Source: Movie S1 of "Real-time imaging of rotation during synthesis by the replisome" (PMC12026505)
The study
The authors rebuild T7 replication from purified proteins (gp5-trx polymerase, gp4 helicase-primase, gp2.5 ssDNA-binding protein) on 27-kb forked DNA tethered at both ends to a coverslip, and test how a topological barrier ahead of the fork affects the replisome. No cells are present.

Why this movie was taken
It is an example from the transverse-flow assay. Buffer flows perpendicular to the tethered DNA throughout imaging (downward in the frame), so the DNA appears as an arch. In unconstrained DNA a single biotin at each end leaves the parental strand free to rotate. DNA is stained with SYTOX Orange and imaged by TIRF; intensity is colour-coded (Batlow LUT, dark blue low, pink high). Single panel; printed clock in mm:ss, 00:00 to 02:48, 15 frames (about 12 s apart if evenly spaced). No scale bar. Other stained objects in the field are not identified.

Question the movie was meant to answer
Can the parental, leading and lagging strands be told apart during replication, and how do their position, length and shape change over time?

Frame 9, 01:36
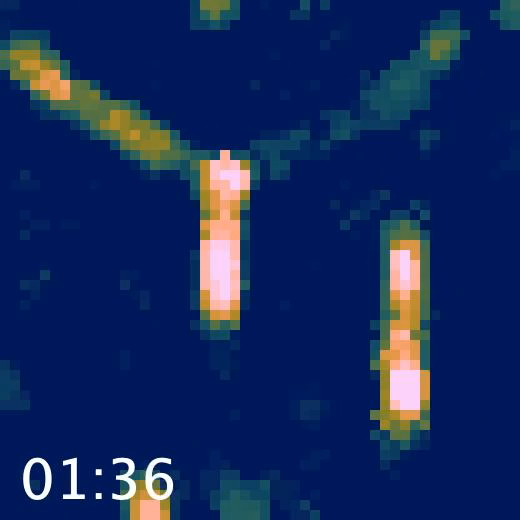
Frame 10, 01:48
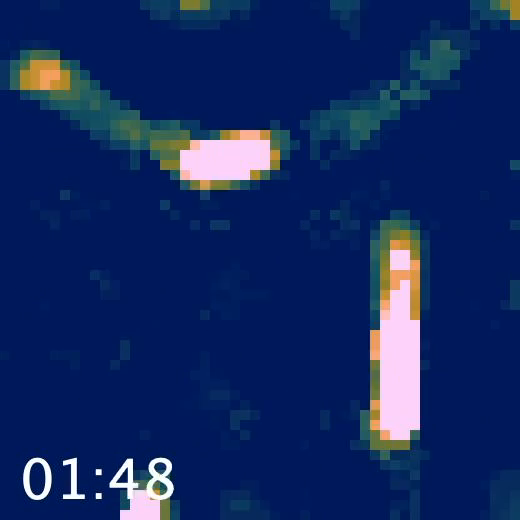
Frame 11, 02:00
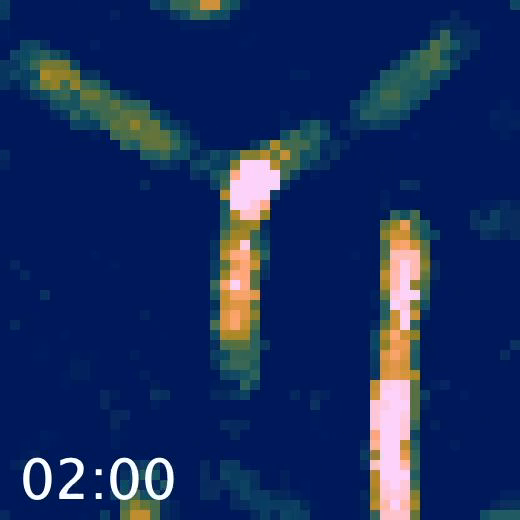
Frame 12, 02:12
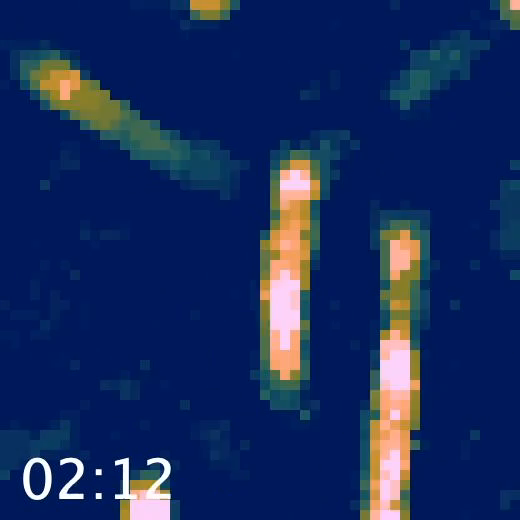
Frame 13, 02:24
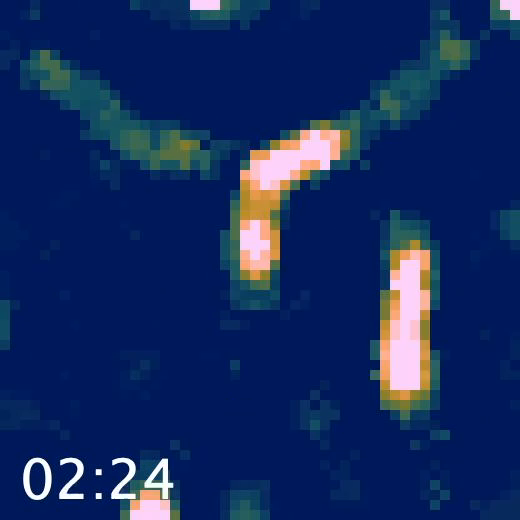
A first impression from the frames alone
The point where the lagging arm leaves the tether may trail the true fork: the front of dense DNA advances more evenly than the visible branch. Seen: the branch barely moves by 02:00, jumps at 02:12, drops back behind its 02:12 position at 02:24, then leaps forward at 02:36. The front edge of the dense DNA only moves toward the far anchor, in mostly similar steps by eye, with small steps at 02:00 and 02:48. At 02:00 a short stretch of intermediate brightness projects beyond the branch onto the parental side, and at 02:12 the branch sits close to where that stretch ended. Inference: the replisome sits at the front edge, and the lagging arm can stay wound or laid along the leading daughter for up to a few kb behind it. Release then lets the branch catch up. The apparent burst near 200 bp/s at 02:12 would then be mostly unwrapping, with steadier synthesis underneath. If so, the lag between branch and front gives a direct reading of how much daughter is intertwined. This is one molecule, and the edge depends on threshold and blur.

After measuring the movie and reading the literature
DNA side-arm once trails the copying front
In 1 of 7 usable frames of one twist-locked DNA molecule, the visible side-arm of new DNA clearly sat behind the front of a bright, bunched-up stretch, which fits the authors' own account of new DNA winding around its sister, though no labelled protein shows where the copying machine was.

The decisive test, a labelled replisome under sideways flow, is not in the material viewed, and the clear effect is one frame in one molecule.

The movie follows T7 proteins copying one DNA. Its frames match Fig. 4A, and arm length follows the lagging trace in Fig. 4B (r = 0.995). It is therefore Movie S2, with the far end locked against rotation; media-1 is the freely rotating control.

The reader compared the side-arm's exit point with the leading edge of bright DNA. From 01:24 to 02:48 the edge only advances, with step SD 0.76 px, while the branch jumps, retreats and leaps with SD 3.96 px. Much of this contrast comes from 02:24: without it the rate SDs are 1.55 and 0.73 px per frame. After removing the arm's half-width, the gap is clear in 1 of 7 frames, weak in 2 and near zero in 4. The edge also retreats 4.6 px just before the chosen window, so it is not steady throughout.

At 02:24 the arm shortens, a dense run extends 5-6 px beyond the arm edge and the branch steps back; 12 s later branch and front coincide. The control shows 0 of 8 backsteps and 0 of 9 frames with a run of 2 px or more. Dense stretches beyond the arm appear in 2 of 3 constrained stills in Fig. S6, but they persist over several frames, which does not show prompt release. Treating the branch as the fork would need about 400 bp/s, above the plotted rates, although tether motion could inflate that figure. The simplest inference is that lagging DNA was wound or laid along the leading daughter behind the fork. Winding and folding cannot be told apart here.

Some evidence points the other way. The authors' leading trace is near the front at 02:00 and 02:24 but as close or closer to the raw branch in 5 of 7 frames, and it is itself uneven. Labelled polymerase without flow shows stained DNA spread around it, possibly on both sides. At 02:12 the front advanced 3.2 px of a 4.6-px branch step, so that burst was not mostly unwrapping.

The source already reports wrapping with continued synthesis, plots leading length at 18.0 kb during the retraction, and its published version admits the replisome is hard to place during rotation. What remains is a measurement caution: a visible junction may itself trail the fork.

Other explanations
(a) Fork at or near the branch, lagging DNA thrown forward over the parental side (20%). For: the dense run is on the parental side of the arm; S8B permits DNA ahead of gp5. Against: about 400 bp/s needed; branch falls behind its earlier place.
(b) Tether or flow fluctuation displaces the junction (10% alone; may add to frame 13). For: 4.6-px retreat at frames 6-7. Against: front and branch move in opposite directions at frame 13 and fluctuation does not make a dense run ahead of the arm.
(c) Edge versus centreline offset and blur: accounts for most of the raw gap in frames 8, 9, 12, 14; not frame 13.
(d) Surface sticking or a passing DNA (5%): not excluded; the neighbouring rod is separate at that frame.

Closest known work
Nearest: PMC12026505 (opened, source) and PMC12757025 (opened in part, its published version). Same: this molecule, wrapping of lagging around leading, continued leading synthesis, and a printed caveat about locating the replisome. Left as new: only the idea that a visible junction can itself trail the fork and that the distance could be measured; evidence here is 1 frame of 1 molecule.
PMC13646288 (opened in passages): torque of braided daughters predicts intertwining behind a rotating fork, depending on end geometry; no replicating fork tracked against a branch.
PMC12658067 (abstract in search; opened, but terms returned only references): T7 replisome rotation and torque in a trap.
PMC7803763 (abstract only): intertwined daughters behind the E. coli fork with TopoIV following.

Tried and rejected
Front steadiness in the control could not be compared: parental DNA there is too bright for a fixed threshold. Replaced by counting bright pixels beyond the arm edge and branch backsteps in both movies; a single 1-px run at level 600 was found in control frame 17. Absolute levels were compared between two display-scaled movies, so staining or scaling differences could contribute. Mass balance was not usable (saturation; total brightness varies from frame to frame). The first arm-length match gave r = 0.80 because frame 14's faint arm was cut short; excluding it or using its full length gave 0.995. Reference drift as cause of the frame-13 backstep was rejected. S6, S4 and S8 were read by eye only.

